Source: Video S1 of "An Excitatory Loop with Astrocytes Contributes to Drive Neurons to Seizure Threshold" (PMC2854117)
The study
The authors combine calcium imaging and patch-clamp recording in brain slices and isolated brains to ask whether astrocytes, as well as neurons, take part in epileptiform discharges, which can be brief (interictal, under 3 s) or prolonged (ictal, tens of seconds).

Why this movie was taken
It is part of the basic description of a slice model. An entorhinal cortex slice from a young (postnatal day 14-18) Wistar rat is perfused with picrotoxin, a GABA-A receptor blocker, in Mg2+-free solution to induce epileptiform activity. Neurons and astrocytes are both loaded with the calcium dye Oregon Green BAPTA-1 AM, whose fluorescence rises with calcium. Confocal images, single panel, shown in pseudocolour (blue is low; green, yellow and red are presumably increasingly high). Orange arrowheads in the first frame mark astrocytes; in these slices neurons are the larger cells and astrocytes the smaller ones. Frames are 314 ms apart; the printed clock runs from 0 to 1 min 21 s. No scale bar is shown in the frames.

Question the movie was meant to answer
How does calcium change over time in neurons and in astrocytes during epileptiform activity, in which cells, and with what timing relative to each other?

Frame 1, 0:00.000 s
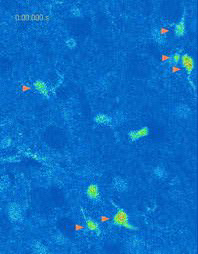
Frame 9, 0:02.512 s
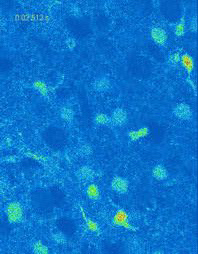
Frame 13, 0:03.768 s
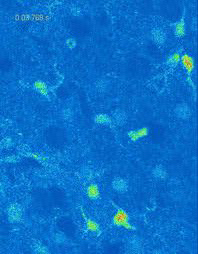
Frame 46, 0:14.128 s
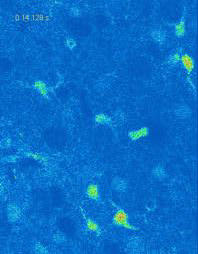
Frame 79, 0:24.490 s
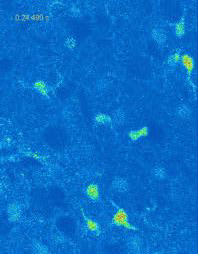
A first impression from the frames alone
One astrocyte answers a single isolated interictal burst, branches before body. Seen: the neurons flash once at 2.5 s. This cell's branches emerge about 0.6 s later, its body begins to brighten about 1 s after the burst, and both return to rest by about 9-10 s. Its touching neighbour and most other marked bodies do not clearly respond. Established: intense synaptic activity can evoke IP3-dependent calcium release in astrocyte processes that reaches the soma. Inference: this cell has an unusually low threshold or sits at highly active synapses, so whole-cell astrocyte recruitment is not strictly limited to the ictal discharge. Only one isolated burst exists in the movie.

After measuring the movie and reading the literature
One astrocyte answers one brief neuronal burst
In a seizure-prone brain slice, one brief burst of neuronal firing was followed within about a second by a large calcium rise in one of six marked astrocytes, branches before body; the authors already report the single-cell response, and one event cannot show that the burst caused it.

What cannot be shown comes first. The movie holds one interictal burst and no blocker, so cause and mechanism are untested. The only substitute, the separated bursts after the seizure, speaks against reliable burst-following: the cell fails to answer four of four late ones, and its late transient begins a few frames before the burst I had first credited it to.

What is seen is solid. Neurons flash together at 2.5 s. One of six marked astrocytes then brightens strongly: lacy branches about 0.6 s after the burst, body about 1.25 s after it, near rest by 8-9.5 s. In a difference map it and its arbor are the only strong signal. The branch response far exceeds 132 displaced placements of the same mask, drift is negligible, and raw colour channels agree. Branches lead the body by 0.60-0.88 s at half-rise over 24 analysis settings, though that is two to three frames in one event. A second marked cell shows a weak bump just beyond its quiet range; the other four do not. So 'only one' holds for a strong response.

The best reading is that the burst triggered or helped trigger this response, at about 0.6. For it: the short delay, silence of the cell in frames 31-93, and its being the first of six marked somata at the one seizure. The main rival, a spontaneous oscillation, stands at about 0.35. From the paper's mean oscillation rate I calculate a 1% chance for a chosen cell and 5.8% for any of six, but this cell may oscillate faster, and its fluorescence was already falling before the burst for unknown reasons. 'Unusually low threshold' and IP3 remain inference.

The source paper has the core of it. The caption of this video says the interictal discharge 'activates only one astrocyte'; Figure 1B plots the transient, its late second peak and a small bump in another cell; Figure 1E counts interictal responders at a few percent. The authors treat such events as independent oscillations. In Figure S7D two interictal bursts have no obvious astrocyte response. The first reader's exception was thus already reported and quantified.

Branch-before-body timing for this event is not in what I read, but the order is established elsewhere: arbor before soma with a spatial threshold in PMC11649242, distal processes before soma in PMC10278990. At seizure onset the lead shrinks to about one frame or less. What remains is one cell that answered once and later went first, which is little. The other movies could not test it.

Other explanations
1. Spontaneous oscillation that happened to fall after the burst, about 0.35. For: the late transient that precedes the burst at frame 166, four failures, the unexplained decline in frames 1-8, the paper's statement that interictal discharges only raise the rate of independent oscillations. Against: at its 0.48 peaks/min (Figure S1B) chance of an onset within 1.25 s is 1.0% for one chosen cell and 5.8% for any of six (my calculation, which assumes random timing and the mean rate; A may oscillate faster). 
2. Neuropil or neighbour glow, under 0.03: branch-shaped, delayed, survives local subtraction and displaced masks. 
3. Drift, focus, display or compression, under 0.02: at most 0.1 px, other cells flat, raw channels agree. 
4. For the branch-first order only: easier detection or nonlinear pseudocolour, about 0.15. Normalised half-rise lead survives all 24 settings, but calcium is uncalibrated and it is one event. At seizure onset the lead is only 0.10-0.33 s, about one frame or less. 
5. A is not an astrocyte, about 0.05: the authors class cells by small size and high-K+ response in such slices (Figure S7), but no such test of A is shown.

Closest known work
Nearest for the event: PMC2854117 (source, opened): same cell, same event, reported and plotted. Nearest for the order: PMC11649242 (eLife 2024, opened in passages): sensory-evoked calcium starts in the arbor and precedes the soma (11.1 against 13.2 s) with a spatial threshold for whole-cell spread; differs in vivo, sensory, IP3R2 tested. PMC10278990 (2023, opened in passages): locomotion-evoked calcium runs from distal processes to soma. PMC3352897 (2012, opened in passages): astrocytes in 4-AP epileptiform activity. Abstract only: PMC11089000 (centripetal propagation), PMC4471369 (astrocyte synchronization in seizure-like events). Gomez-Gonzalo 2011 on ictal but not interictal activation of endfeet was searched for but not returned. LEFT AS NEW: only the branch-first timing in this one event, and A's being first of six at the one seizure; both small.

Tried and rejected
Withdrawn after re-check: that A responded to the burst at frame 166; with drift correction its rise precedes that burst. The rise at frame 94 (+0.93) includes the seizure burst at 99 and is not an isolated response. Rejected: bleed-through, drift, display. Branch-before-body in other cells at seizure onset: process pixels precede soma in 4 of 5 (B, C, D, E; F equal, 18 px), but no neuropil subtraction was done and neuropil rises early, so this does not count as support. Soma half-rise fits for the unmarked small bodies (99.0-103.5) rest on weak signals and were not used, so 'first' applies to the six marked cells only. S2-S4 could not test it.

